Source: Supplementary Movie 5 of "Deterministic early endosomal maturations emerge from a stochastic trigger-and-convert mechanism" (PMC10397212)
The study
The authors film endosomes in living cultured human cells and ask how very early endosomes, marked by the protein APPL1, and early endosomes, marked by EEA1, are related, using whole-cell light-sheet imaging, fluorescence lifetime imaging, super-resolution and simulation.

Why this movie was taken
Conventional live imaging does not resolve how the two proteins are arranged on a single endosome. Live RPE1 cells expressing APPL1-EGFP (cyan) and TagRFP-T-EEA1 (magenta) were treated with 100 nM PMA (a phorbol ester), 5 min before and during imaging. They were filmed by widefield microscopy and processed by SRRF (super-resolution by radial fluctuations). Overlap of the two colours looks white. One merged panel. Per the methods, bursts of 100 frames (5 ms exposure) were taken for each channel in turn, every 2 s for about 1 min; how movie frames map onto this is not stated, and there is no clock. The scale bar is unlabelled; it is 1 µm in the related figure. It is not stated whether the whole file shows one field.

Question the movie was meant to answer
How are APPL1 and EEA1 distributed relative to each other on individual endosomes, and does this change over time?

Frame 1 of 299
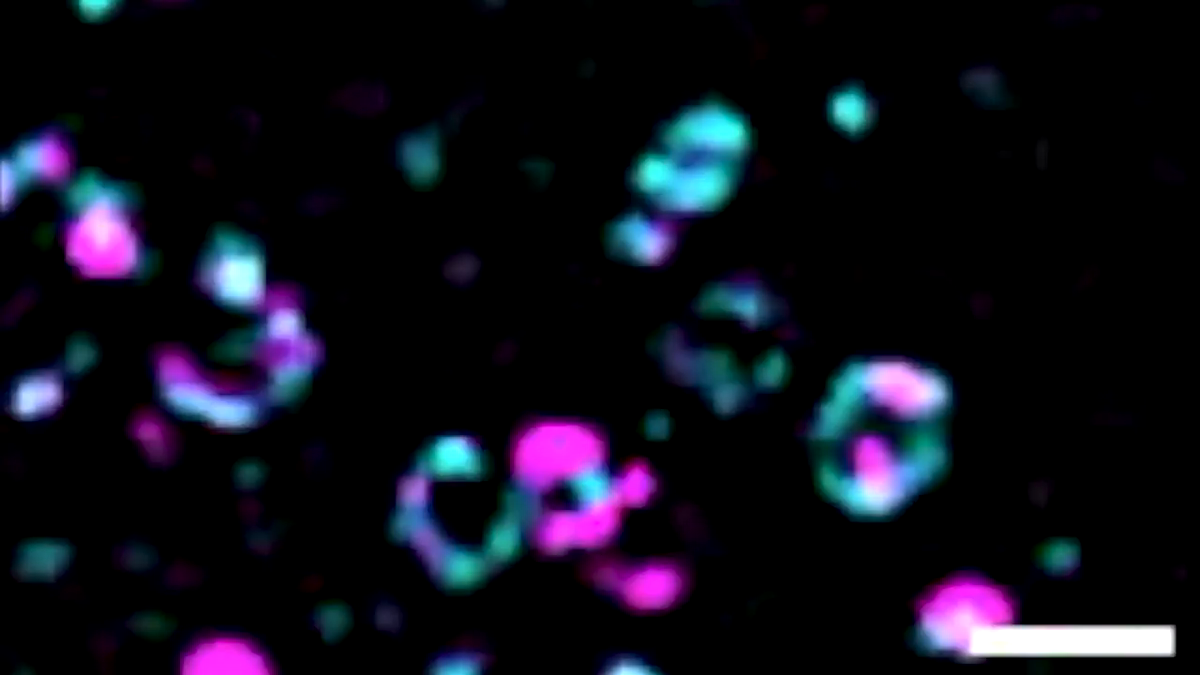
Endosomes carry freshly internalised cargo inward from the plasma membrane, and these RPE1 cells report two Rab5 effectors on their cytosolic face. From other work, APPL1 binds curved membrane through its BAR-PH region and marks very early endosomes. EEA1 is a long coiled-coil tether that binds Rab5 and, through its FYVE domain, PI3P. As PI3P rises, endosomes are thought to exchange APPL1 for EEA1 and become competent for tethering and fusion. The movie asks whether the two proteins mix or hold separate territories on one membrane, and whether that changes. PMA activates protein kinase C and, in other cells, macropinocytosis (PMC10615368), so some of these rings may be macropinosomes, conveniently large enough to resolve.

The population is now mixed. Several endosomes appear as rings, roughly 0.5–0.8 µm across if the bar is 1 µm, because both proteins sit on the limiting membrane around an unlabelled lumen. One is almost purely APPL1; another carries APPL1 around most of its rim with discrete EEA1 patches. A smaller, EEA1-rich ring keeps an APPL1 patch and abuts an APPL1-rich neighbour, though contact alone does not show tethering or fusion. Some small puncta carry mainly one marker. This suggests uneven, partly segregated domains, although SRRF can exaggerate patchiness, the two proteins were imaged in turn so movement can offset them, and one frame cannot give their order in time.

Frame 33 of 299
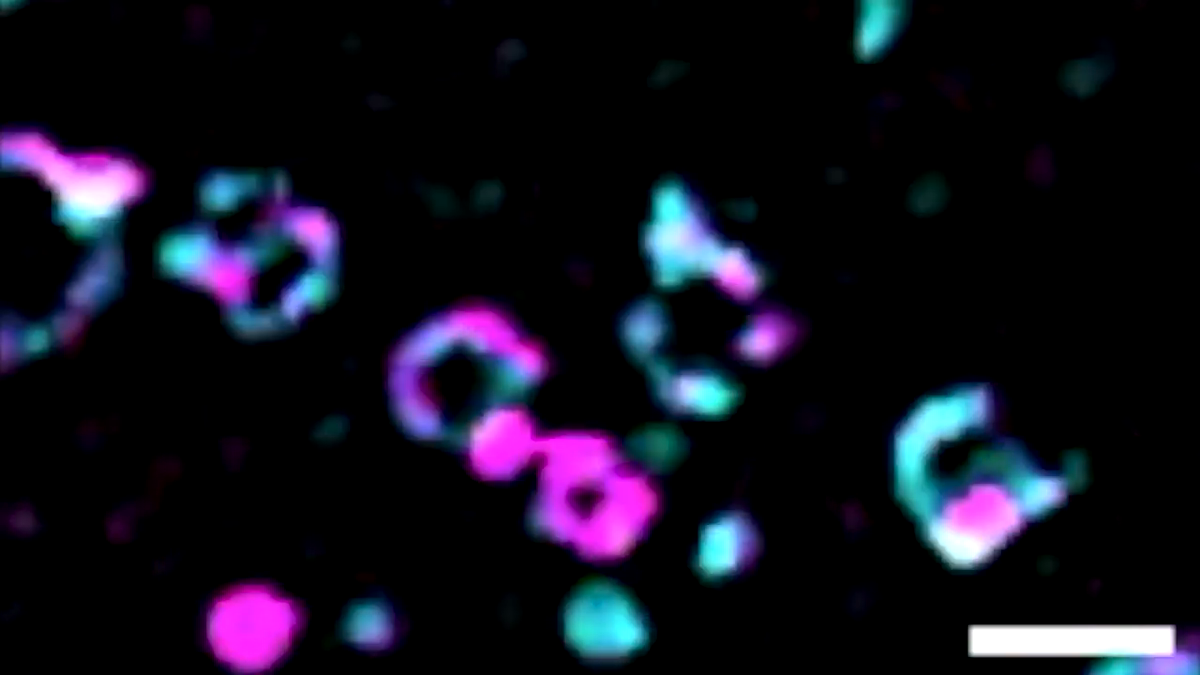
Two APPL1 endosomes appear to become one. An APPL1 vesicle with its own lumen presses onto the fainter APPL1 ring and shares a narrow APPL1 neck with it, an EEA1 spot sitting at their contact. The two lumens then give way to a single, brighter APPL1 ring about 0.66 µm across. Homotypic fusion would explain this, but the merger is not resolved, and an APPL1 knob still comes and goes on top. The enlarged ring carries small, shifting EEA1 spots.

On the far-side endosome, EEA1 never spreads around the rim. It stays gathered in one or two dense patches that shift, sit at opposite poles, and end as one main patch, with APPL1 filling the rest. Patches lasting this long argue against SRRF noise alone, though endosome rotation could also move them.

The EEA1-rich ring has lost most of its APPL1 patch. An EEA1 punctum now sits between it and its APPL1-bearing neighbour, touching each at different moments, and the neighbour now carries a broad EEA1 arc. That could be delivery by tethering or fusion, or recruitment from cytosol; no merger is visible.

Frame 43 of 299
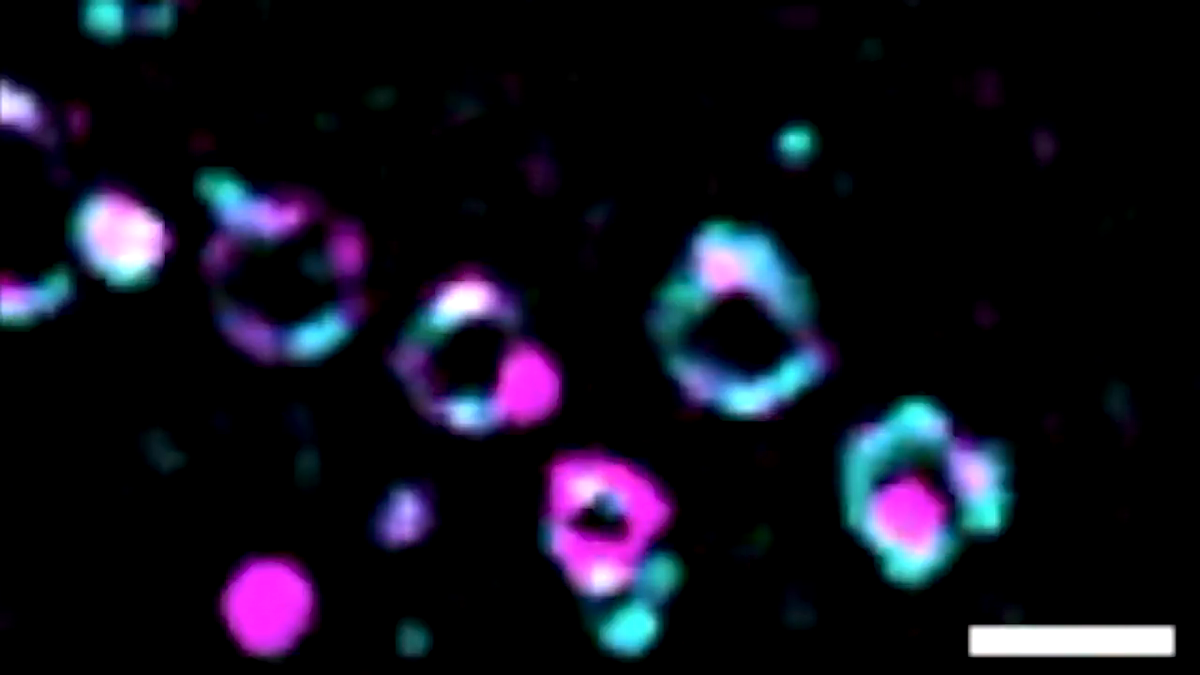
The compact EEA1 punctum has settled against the APPL1-bearing ring. It first bridges both rings, nearly continuous with the EEA1-rich one, then parts from that ring and stays on its neighbour's rim. It remains dense instead of spreading around the membrane, which fits a tethered vesicle that has not fused, or an EEA1 domain held together after fusion; these frames cannot separate the two. The neighbour's broad EEA1 arc has meanwhile broken into a weaker, patchy rim, so my earlier hint of delivery or recruitment there was not lasting gain.

The far-side endosome keeps its main EEA1 patch within an APPL1 rim. A second EEA1 focus becomes distinct partway through and ends paler, overlapping APPL1 on a side lobe. Small APPL1 puncta come to lie against the EEA1-rich ring, yet its rim stays mostly EEA1. Contacts therefore change quickly while each endosome's overall identity holds, probably because bound Rab5 and PI3P stabilise existing EEA1 clusters.

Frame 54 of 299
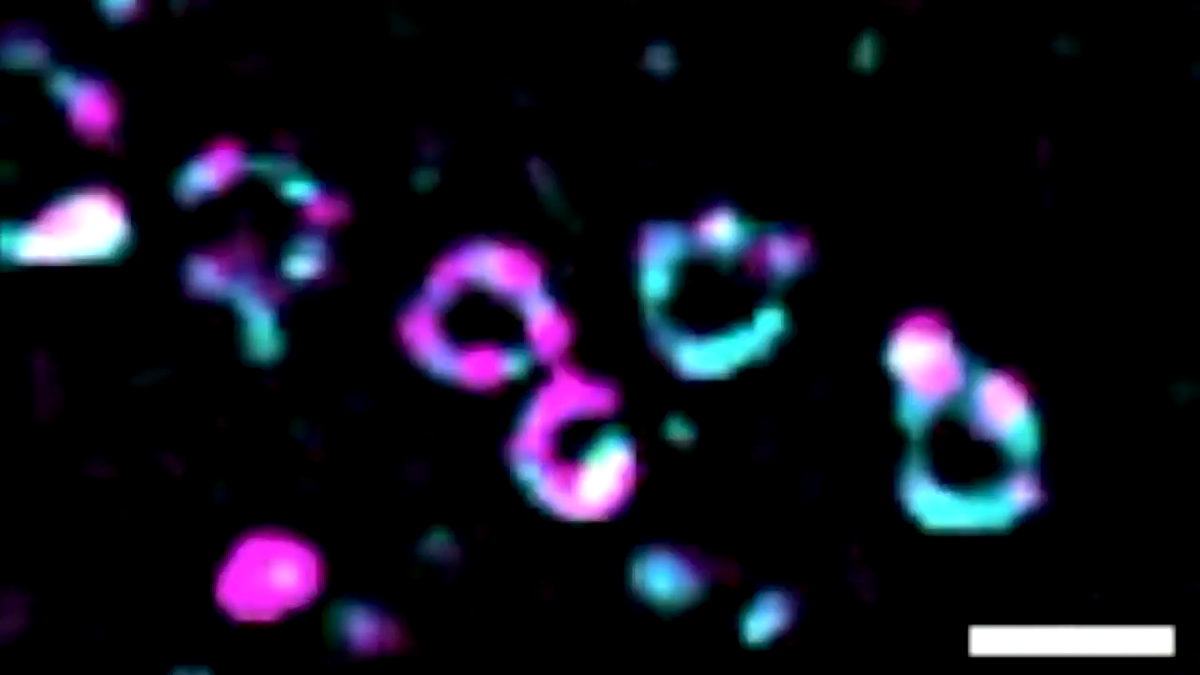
The middle endosome, which carried a mixed rim and a docked EEA1 punctum, is shifting toward EEA1. The punctum first forms an EEA1 bridge to the EEA1-rich ring. EEA1 then appears as two separate foci, and finally covers most of the rim with no distinct punctum left. Fusion that delivered EEA1-bearing membrane, followed by spread, would explain this; so would EEA1 recruitment from cytosol through Rab5 and PI3P. The moment of merger is not resolved. This weakens my earlier view that each endosome's identity holds.

The two EEA1-rich rings now touch through a narrow EEA1 neck but keep separate lumens, which fits tethering better than completed fusion.

The far-side endosome remains mainly APPL1. Its dense EEA1 patch, first seen over the interior, moves to the rim and bulges outward beside the second focus. Rotation, or a tethered vesicle rolling around the surface, could explain this. Conversion is therefore not synchronous, as the large APPL1-rich neighbour also keeps its APPL1 rim with only small, shifting EEA1 spots.

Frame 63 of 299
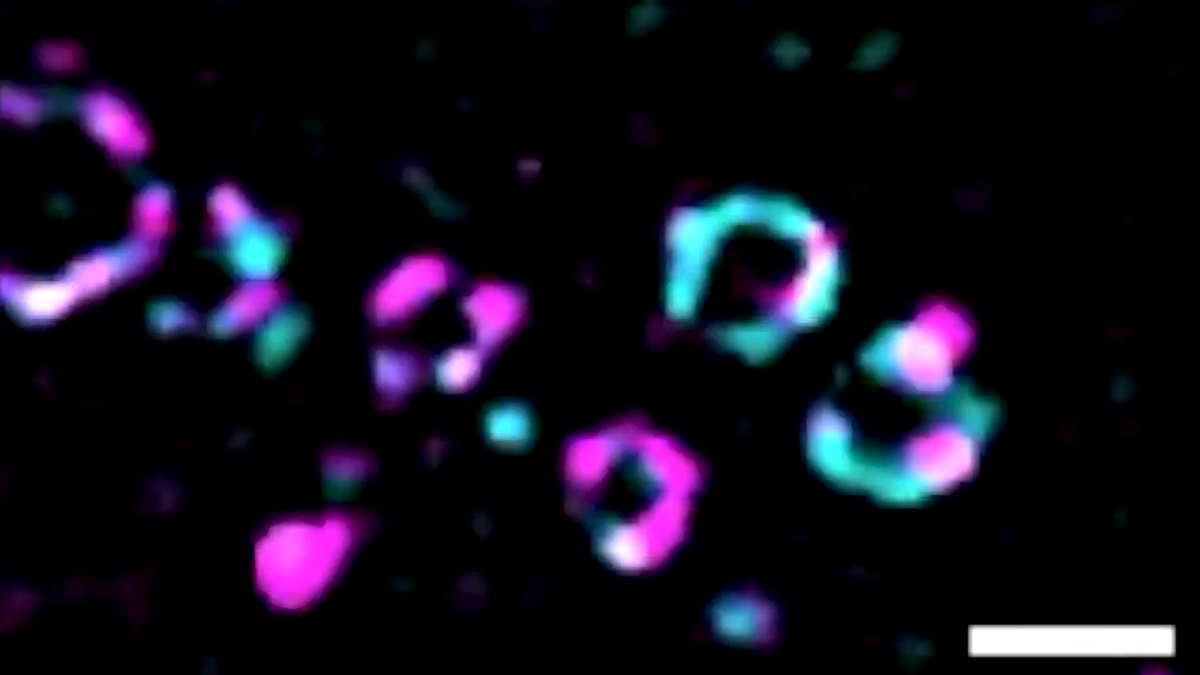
The EEA1-rich body on the far-side endosome is behaving as a separate vesicle that docks reversibly. It hangs from the APPL1 ring by a narrow APPL1-bearing neck, comes free with a clear gap, then returns and ends pressed against the rim. That argues against my earlier idea that rotation alone moved this patch. Release followed by re-docking fits tethers that catch and let go before membranes fuse, though the neck could also mean a brief fission. While free, the vesicle carries some APPL1 overlap on the side facing the ring, so APPL1 may mark the contact site. The ring's own EEA1 patch remains on its rim throughout and the rest stays APPL1, so contact has not converted it.

The two EEA1-rich rings lose their neck and drift apart intact, which supports tethering without fusion. The middle one keeps its mostly EEA1 rim after separating, so its shift has persisted. The large APPL1 neighbour still holds just a small, mobile EEA1 domain.

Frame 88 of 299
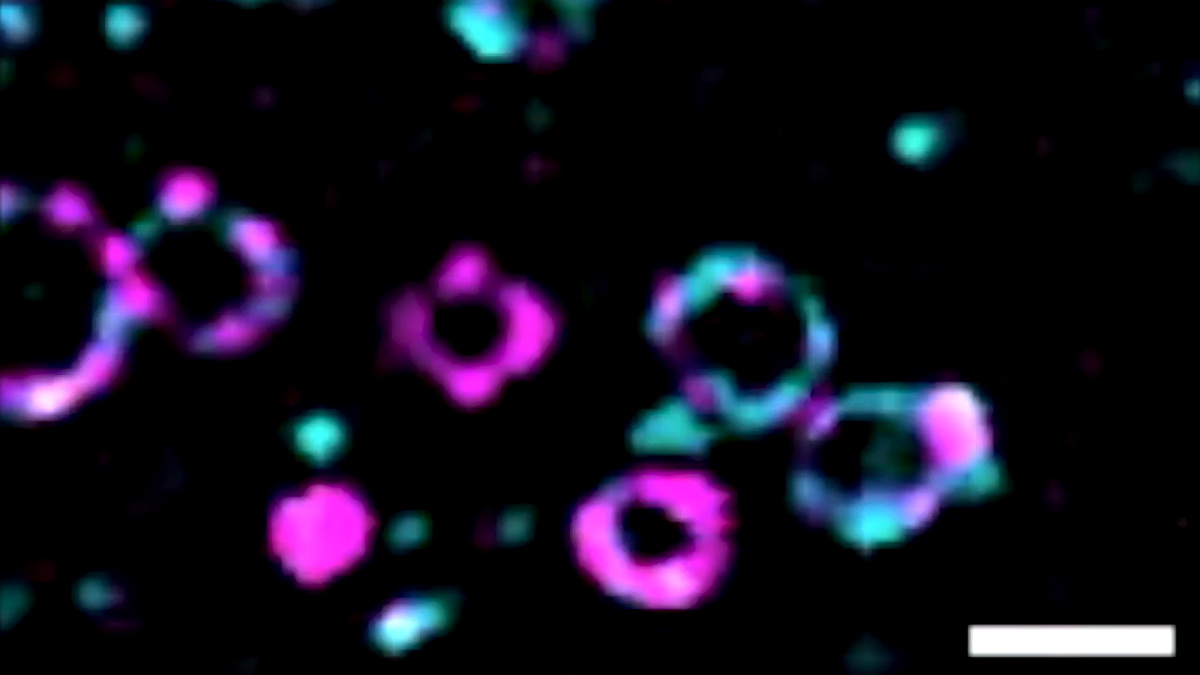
The far-side endosome appears to absorb or firmly re-dock its EEA1 vesicle. The vesicle stays on an APPL1-bearing neck, flattens on the rim, then stands apart again before its EEA1 becomes continuous with the rim's own patch in one broad arc. The ring then closes with one dense EEA1 patch and a smaller focus beside it, while APPL1 keeps most of the remaining rim. The ring has also widened, from about 0.65 to 0.75 µm across, as added vesicle membrane would do. Fusion followed by coalescence of EEA1 domains fits, but the instant of merger is unseen, and stable docking plus rotation remains possible.

The middle ring ends almost purely EEA1, its last APPL1 now gone. The EEA1-rich ring below keeps gaining and losing APPL1 patches, touches an APPL1 punctum, and finishes with an EEA1 rim and APPL1-bearing membrane just outside. APPL1 may therefore unbind, or leave on a separating vesicle.

The large APPL1 ring looks thinner and patchier in APPL1, with several small EEA1 spots. Its EEA1-to-APPL1 balance has not moved, however, so conversion there is unproven.

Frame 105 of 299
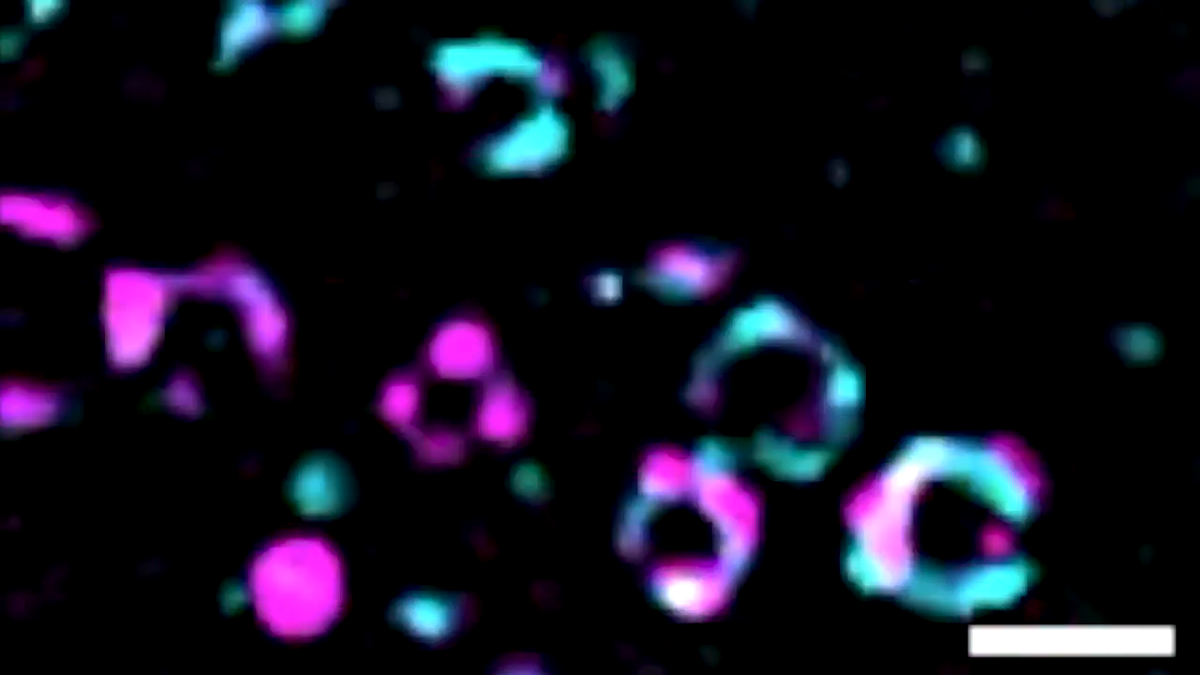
The far-side endosome keeps its large EEA1 patch as one compact domain while that domain travels more than a quarter of the way around the rim, from the outer side, over the top, to the side facing its neighbours. The patch has lost its neck and now curves with the membrane, which strengthens the case for incorporation, though tight docking remains possible. A smaller EEA1 focus persists on the opposite side, so whole-endosome rolling is a likely cause; EEA1 has not spread, and APPL1 still holds the remaining rim.

The EEA1-rich ring below breaks into EEA1 segments and regains APPL1 between them, while APPL1-bearing membrane bridges it to the large APPL1 ring. Exchange there is evidently not one-way, and APPL1 may be arriving through this contact or rebinding from cytosol.

The large ring stays mainly APPL1, so the early exchange I suggested has not advanced. A small mixed vesicle ends beside it where EEA1-tipped projections had stood, possibly by fission. The middle ring remains EEA1, now in separate foci.

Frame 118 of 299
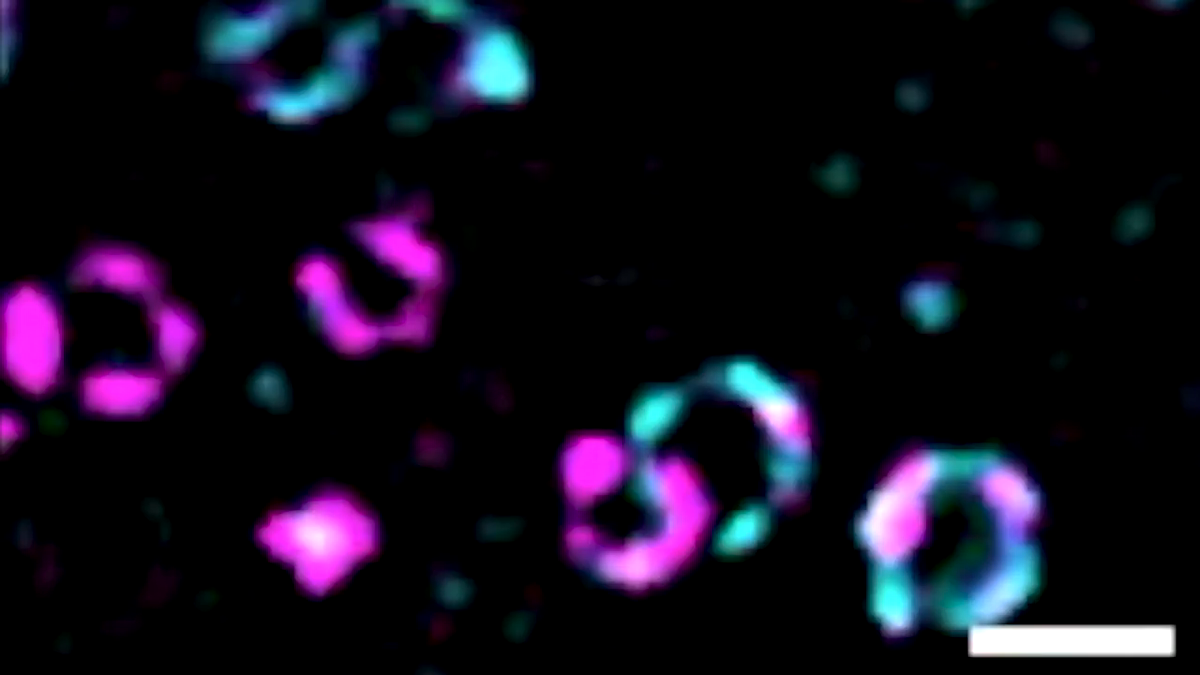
The EEA1-rich ring has docked broadly onto the large APPL1 ring, yet the two membranes keep their own coats. They first separate by a clear gap, then meet through a small APPL1 spot, and finally share a wide face where the APPL1 ring is drawn into a teardrop and its rim gapes. The contact is mostly EEA1 with some APPL1 overlap, as expected if EEA1 tethers hold the pair. Two lumens remain visible, so fusion is not shown, and one endosome could partly overlie the other. The large ring's free rim stays APPL1 with a small EEA1 focus.

The EEA1-rich ring has again lost most of its APPL1 segments, so the gain I noted was transient. The middle ring's separate foci were too: its EEA1 rim closes and breaks repeatedly as it moves away.

The far-side endosome keeps its main EEA1 patch and gains a clearer second one opposite. It briefly extends an EEA1-tipped arm that then appears detached, possibly fission or a departing tethered vesicle.

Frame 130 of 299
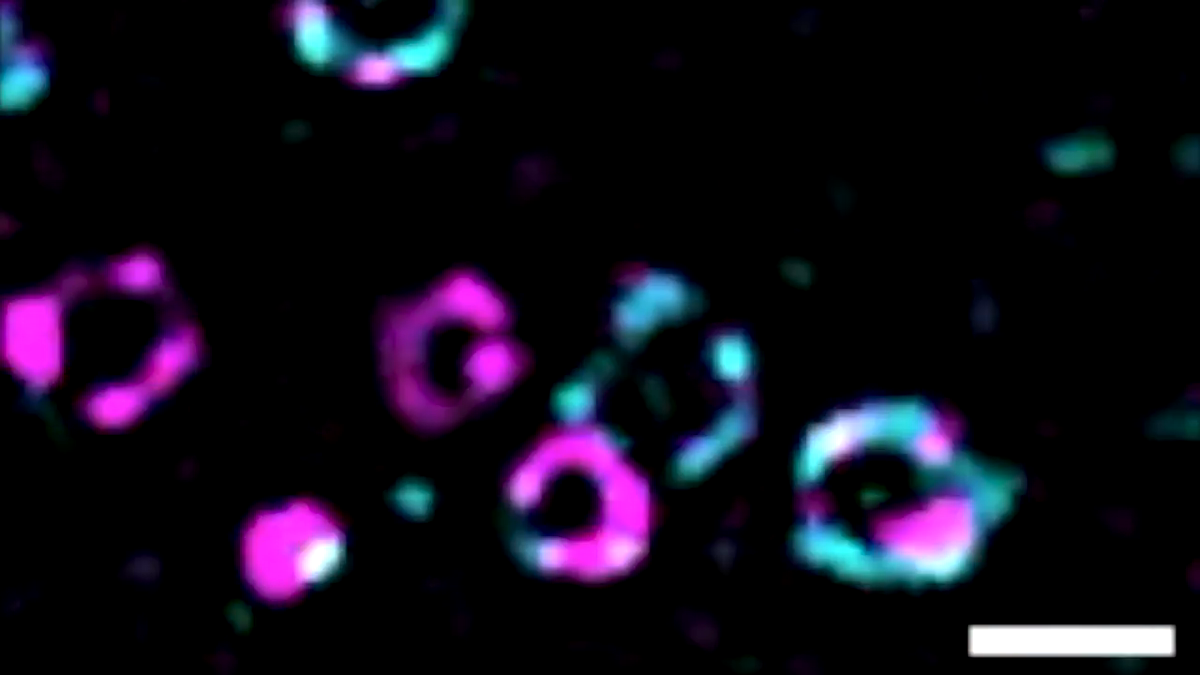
The far-side endosome's main EEA1 patch moves independently of its second focus, correcting my earlier preference for whole-endosome rolling. The patch travels about a third of the way around, from the side facing its neighbours through the bottom to the outer side, while the smaller focus stays near the outer edge, so the angle between them narrows. A drifting EEA1 domain would do this, but so would a docked vesicle creeping over the surface. The patch often bulges over the interior with APPL1 outside it, so my case for incorporation weakens.

The large APPL1 ring pivots on the EEA1-rich ring. Their broad face shrinks to a small mixed contact, the teardrop relaxes, and both lumens stay distinct, favouring a flexible tether over fusion.

APPL1 on the compact EEA1 vesicle moves to its edge, briefly stands alongside as a punctum, then overlaps again, probably reversible docking. The middle ring remains EEA1 without visible APPL1.

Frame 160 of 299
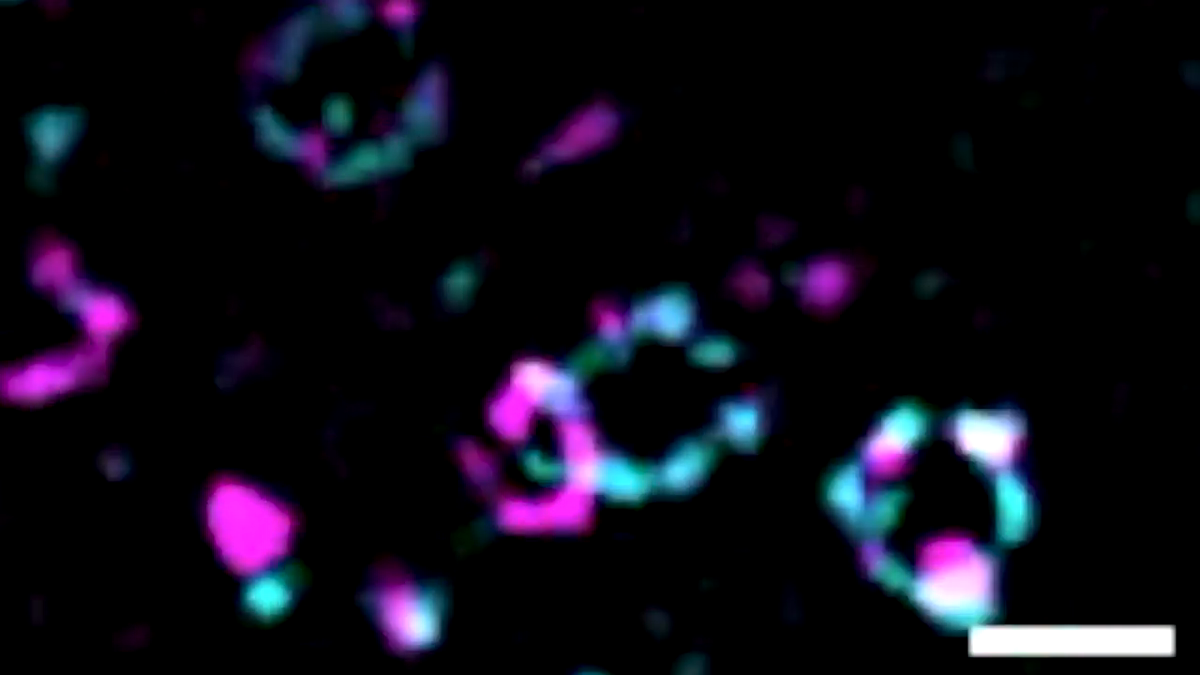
The middle endosome is drawn out at the junction of the other two rings. It first lies against the side of the large APPL1 ring, where EEA1 and APPL1 overlap, then opens and stretches into a string of EEA1 beads that leads into the place where the large ring meets the EEA1-rich ring. By the end only loose EEA1 puncta remain nearby. Its membrane may be fusing with one of the two, or it may be tubulating and fragmenting; tilt out of focus is also possible, and no merger is resolved.

The EEA1-rich ring meanwhile presses back into the large APPL1 ring, and a mixed spot at their contact grows into a shared face. A bright APPL1/EEA1 focus sits on that face, then EEA1 lines it as a nearly flat wall, while APPL1 holds the rest of the large ring. Both lumens remain, so this fits tightened tethering, perhaps hemifusion, or partial overlap in depth, but not completed fusion.

The APPL1 punctum leaves the compact EEA1 vesicle, swings around it and touches again, supporting reversible docking. The far-side endosome briefly touches the large ring without converting, and its main EEA1 patch persists amid APPL1.

